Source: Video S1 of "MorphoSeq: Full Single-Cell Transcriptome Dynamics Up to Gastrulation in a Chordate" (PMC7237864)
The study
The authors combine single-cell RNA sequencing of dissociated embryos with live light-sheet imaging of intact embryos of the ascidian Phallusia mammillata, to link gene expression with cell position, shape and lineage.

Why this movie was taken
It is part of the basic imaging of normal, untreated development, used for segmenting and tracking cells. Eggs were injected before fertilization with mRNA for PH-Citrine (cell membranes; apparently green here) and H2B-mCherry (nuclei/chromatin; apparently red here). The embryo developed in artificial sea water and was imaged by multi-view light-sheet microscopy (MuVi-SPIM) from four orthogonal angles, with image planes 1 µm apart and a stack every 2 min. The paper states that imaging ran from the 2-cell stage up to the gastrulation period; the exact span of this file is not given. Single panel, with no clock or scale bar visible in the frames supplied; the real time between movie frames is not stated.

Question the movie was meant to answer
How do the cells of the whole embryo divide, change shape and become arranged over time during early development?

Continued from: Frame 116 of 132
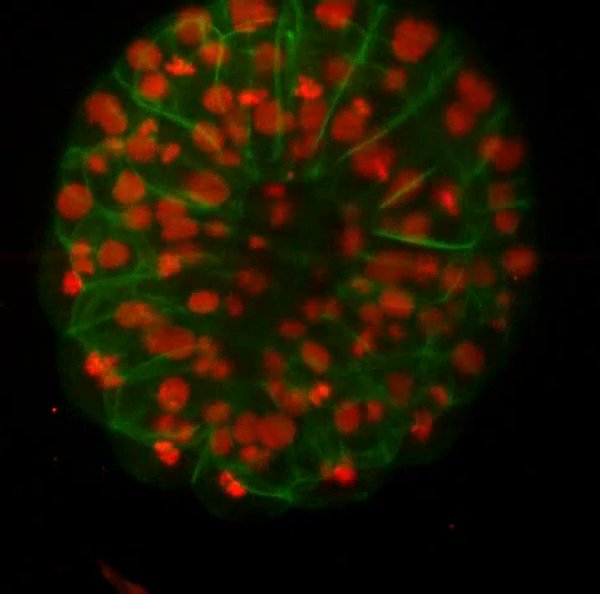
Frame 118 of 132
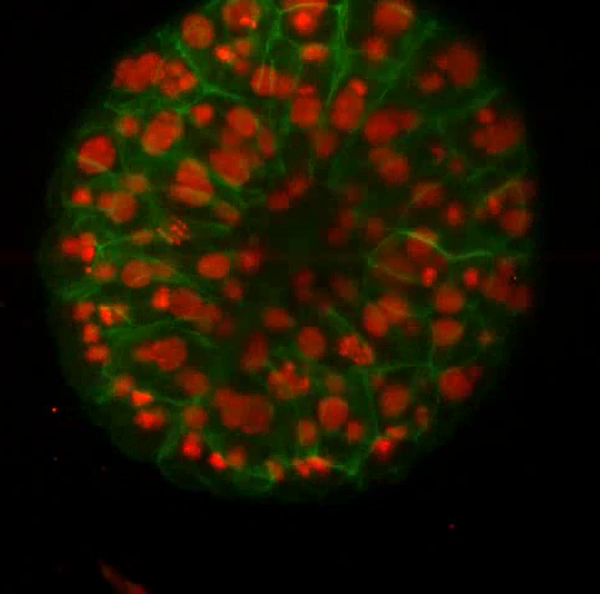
The embryo is completing anaphase in the neural- or notochord-like arc anterior to the hollow, with the posterior rim close behind. In the arc, condensed H2B-mCherry masses split first: several resolve into separated pairs, and small, smoother bodies then appear there, fitting early nuclear rebuilding. The two-lobed rim clusters also become paired masses, and their bulges shrink, probably as mitotic cortical tension falls.

A few cells nearer the hollow lag behind. Two on opposite flanks go from grainy nuclei to resolved chromosomes, as in prometaphase, so staggered lineage-specific cycles continue during gastrulation. I cannot tell whether they are a bilateral pair.

Nuclei also circle the hollow in one direction: one flank moves anteriorly while the other moves posteriorly, fastest in the second step. This coherent turning is probably whole-embryo rotation about the animal-vegetal axis, not tissue flow. It masks any small inward movement, and the hollow remains open without clear narrowing or deepening. The putative B7.6 pair still cannot be identified.

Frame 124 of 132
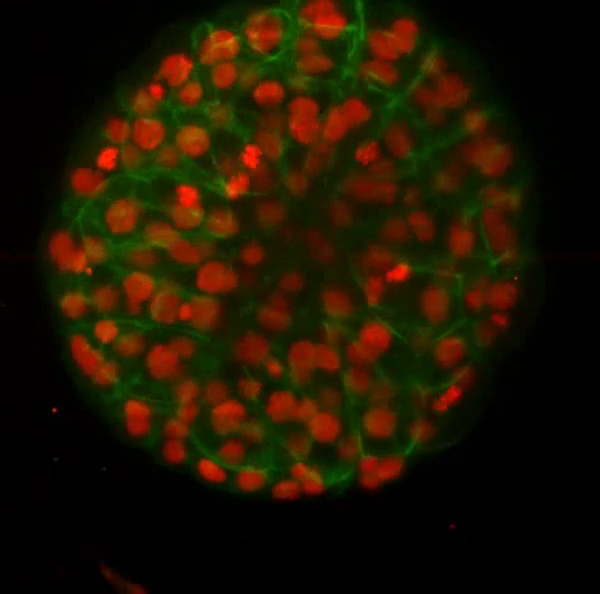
The embryo passes from one mitotic wave to the next while its vegetal hollow stays open. Around the posterior rim and the neural- or notochord-like arc, paired compact H2B-mCherry masses become larger, smoother nuclei, and the scalloped outline rounds up again as daughters re-enter interphase and probably lose mitotic cortical tension. One of the lagging flank cells near the hollow splits its chromosomes in the first two steps, and its daughter nuclei then smooth.

A new, smaller set enters mitosis from about midway. Two cells on opposite flanks turn grainy in the same step and compact in the next; their matched timing suggests a bilateral pair across a tilted midline. Cells closer to the hollow then condense on both sides, several only at the end, and one on the far flank appears plate-like. Some could be late mesendodermal cells, but their fates are unknown.

Dim, probably deeper nuclei still surround the hollow without clear net convergence, so invagination is not visibly advancing here. Turning is also weaker. The putative B7.6 pair remains unidentified.

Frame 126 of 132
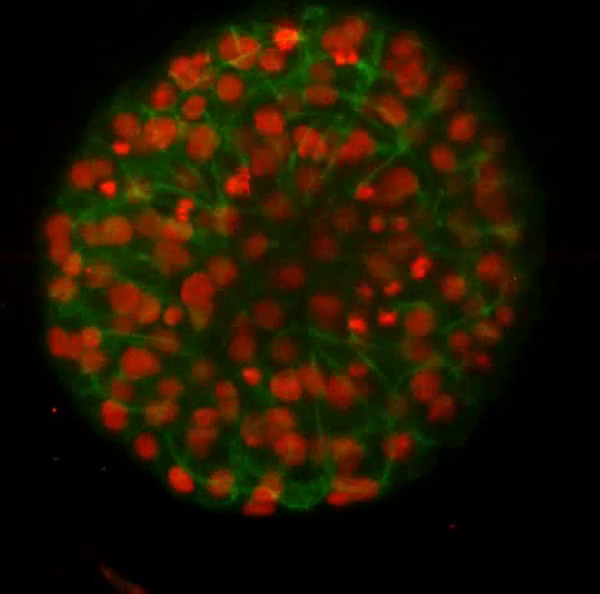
The embryo is carrying the small mitotic set near the hollow into anaphase, and one side runs ahead of the other. The outer flank cell splits first: its compact H2B-mCherry mass becomes two bodies that then move farther apart. Across the midline, the grainy cell nearer the hollow begins to resolve into two dim bodies in that same step. By the last frame, several small, separated chromatin pairs lie on this side, so most of the group has probably divided. Cells facing them across the hollow still hold condensed, partly lobed chromosomes. If the two sets are bilateral partners, their timing differs slightly, but lineage is unproven.

Nuclei also circle the hollow together and shift as a group, mostly in the final step. Whole-embryo turning and drift explain this better than tissue flow, and make exact pairing of daughters uncertain. Dim, probably deep nuclei remain within the open hollow, without clear further inward movement. Most surrounding nuclei stay in interphase.

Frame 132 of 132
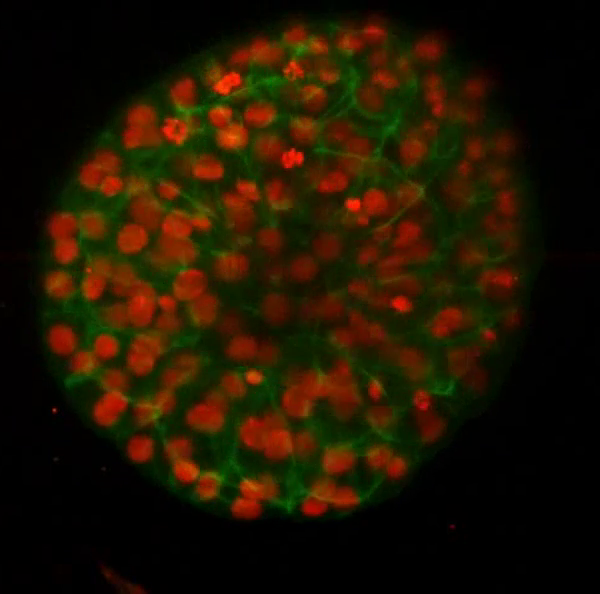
The embryo is drawing more surface cells toward the vegetal hollow while mitosis passes outward to another set. The lagging side completes anaphase in the first two steps: its lobed H2B-mCherry masses become separate bodies, several of which then smooth and swell, so the delay relative to the other side was short.

Just outside them, large nuclei turn grainy and compact from the first step. One reaches probable anaphase by the end, while another remains condensed. Farther out, cells enter prometaphase one by one, showing increasingly staggered cycles.

Nuclei along this newly dividing margin move toward the hollow, whereas deep nuclei and the opposite margin hardly shift. Simple rolling fits this poorly, so surface cells are probably converging over the sunken endoderm, as in ascidian involution and epiboly. On one flank nuclei become elongated toward the hollow among radial PH-Citrine contacts, suggesting stretching. The outline also loses its roundness, although residual turning may contribute. The hollow remains open as the recording ends, so gastrulation is unfinished.

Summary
An ascidian embryo divides its egg without growth, on a nearly invariant, bilateral lineage; maternal determinants and contact signals normally diversify its cells, though neither is visible here. From an apparent four cells (frame 1), it reached about 8 by frame 18, 16 by 35 and 32 by 52, in nearly synchronous cleavages that then loosened. Cells rounded at mitosis and flattened together in interphase, probably as cortical tension rose and fell. Small cells budded beside one end of the midline, probably the posterior.

Two waves produced about 64 cells by frame 72. A late mirrored pair then divided at the putative posterior, probably the germline B6.3 cells. A vegetal-like ring divided around frames 81–86 and peripheral cells around 92–99, giving roughly 112 cells, while central, probably endodermal nuclei stayed in interphase. Between frames 104 and 113 those central cells began sinking inward and themselves entered mitosis. Surrounding cells kept dividing in staggered sets and, by frame 132, were probably converging on the still-open hollow. Real times cannot be given.

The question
The movie answers it partly. It clearly shows near-synchronous cleavages becoming staggered, lineage-like waves (frames 18–52, then 69–99), mitotic rounding with interphase compaction (72–76, 86–99), and mirrored arrangement about a midline contact (35, 81, 93). Invagination is supported by central contacts fading into a hollow bordered by radial contacts (113), and by nuclei shifting inward from three sides (116); a side-view recording from the same study shows the vegetal surface denting. Late convergence (132) is less certain, because the embryo also turns. Overlapping depths hide many contacts and spindle axes, cell counts are approximate, and fates are inferred. The putative B7.6 pair is lost from frame 116. Segmented 3D stacks would be needed to follow every cell.

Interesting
1. Mirrored cells often divide one or two frames out of step, and the same side seems to lead each time (frames 80–84, 91–98, 104–108, perhaps 125–127). This could be a left-right difference, uneven temperature or illumination, or chance. I am fairly sure of the first three offsets, but less sure of the last because the embryo turns. Tracking the same pairs in many embryos, mounted both ways round, would show whether one side consistently leads.

2. The sinking central cells divide during invagination (109–116), and mitosis continues around the hollow (113–132). In the side-view recording, nuclei lining the dent also condense after it forms. Perhaps the long interphase lets apical constriction start before mitotic rounding can interfere. The overlap is fairly certain, its mechanical role a guess. Forcing these cells into early mitosis, while imaging myosin and cell shape, would test it.

3. Central nuclei become the largest before invagination (93), whereas the putative B7.6 nuclei stay small (to 113). Nuclear size may reflect time in interphase, cell volume or ploidy. The difference is clear, but its cause is not. Measuring nuclear and cell volumes with DNA content, then lengthening interphase, would separate these.

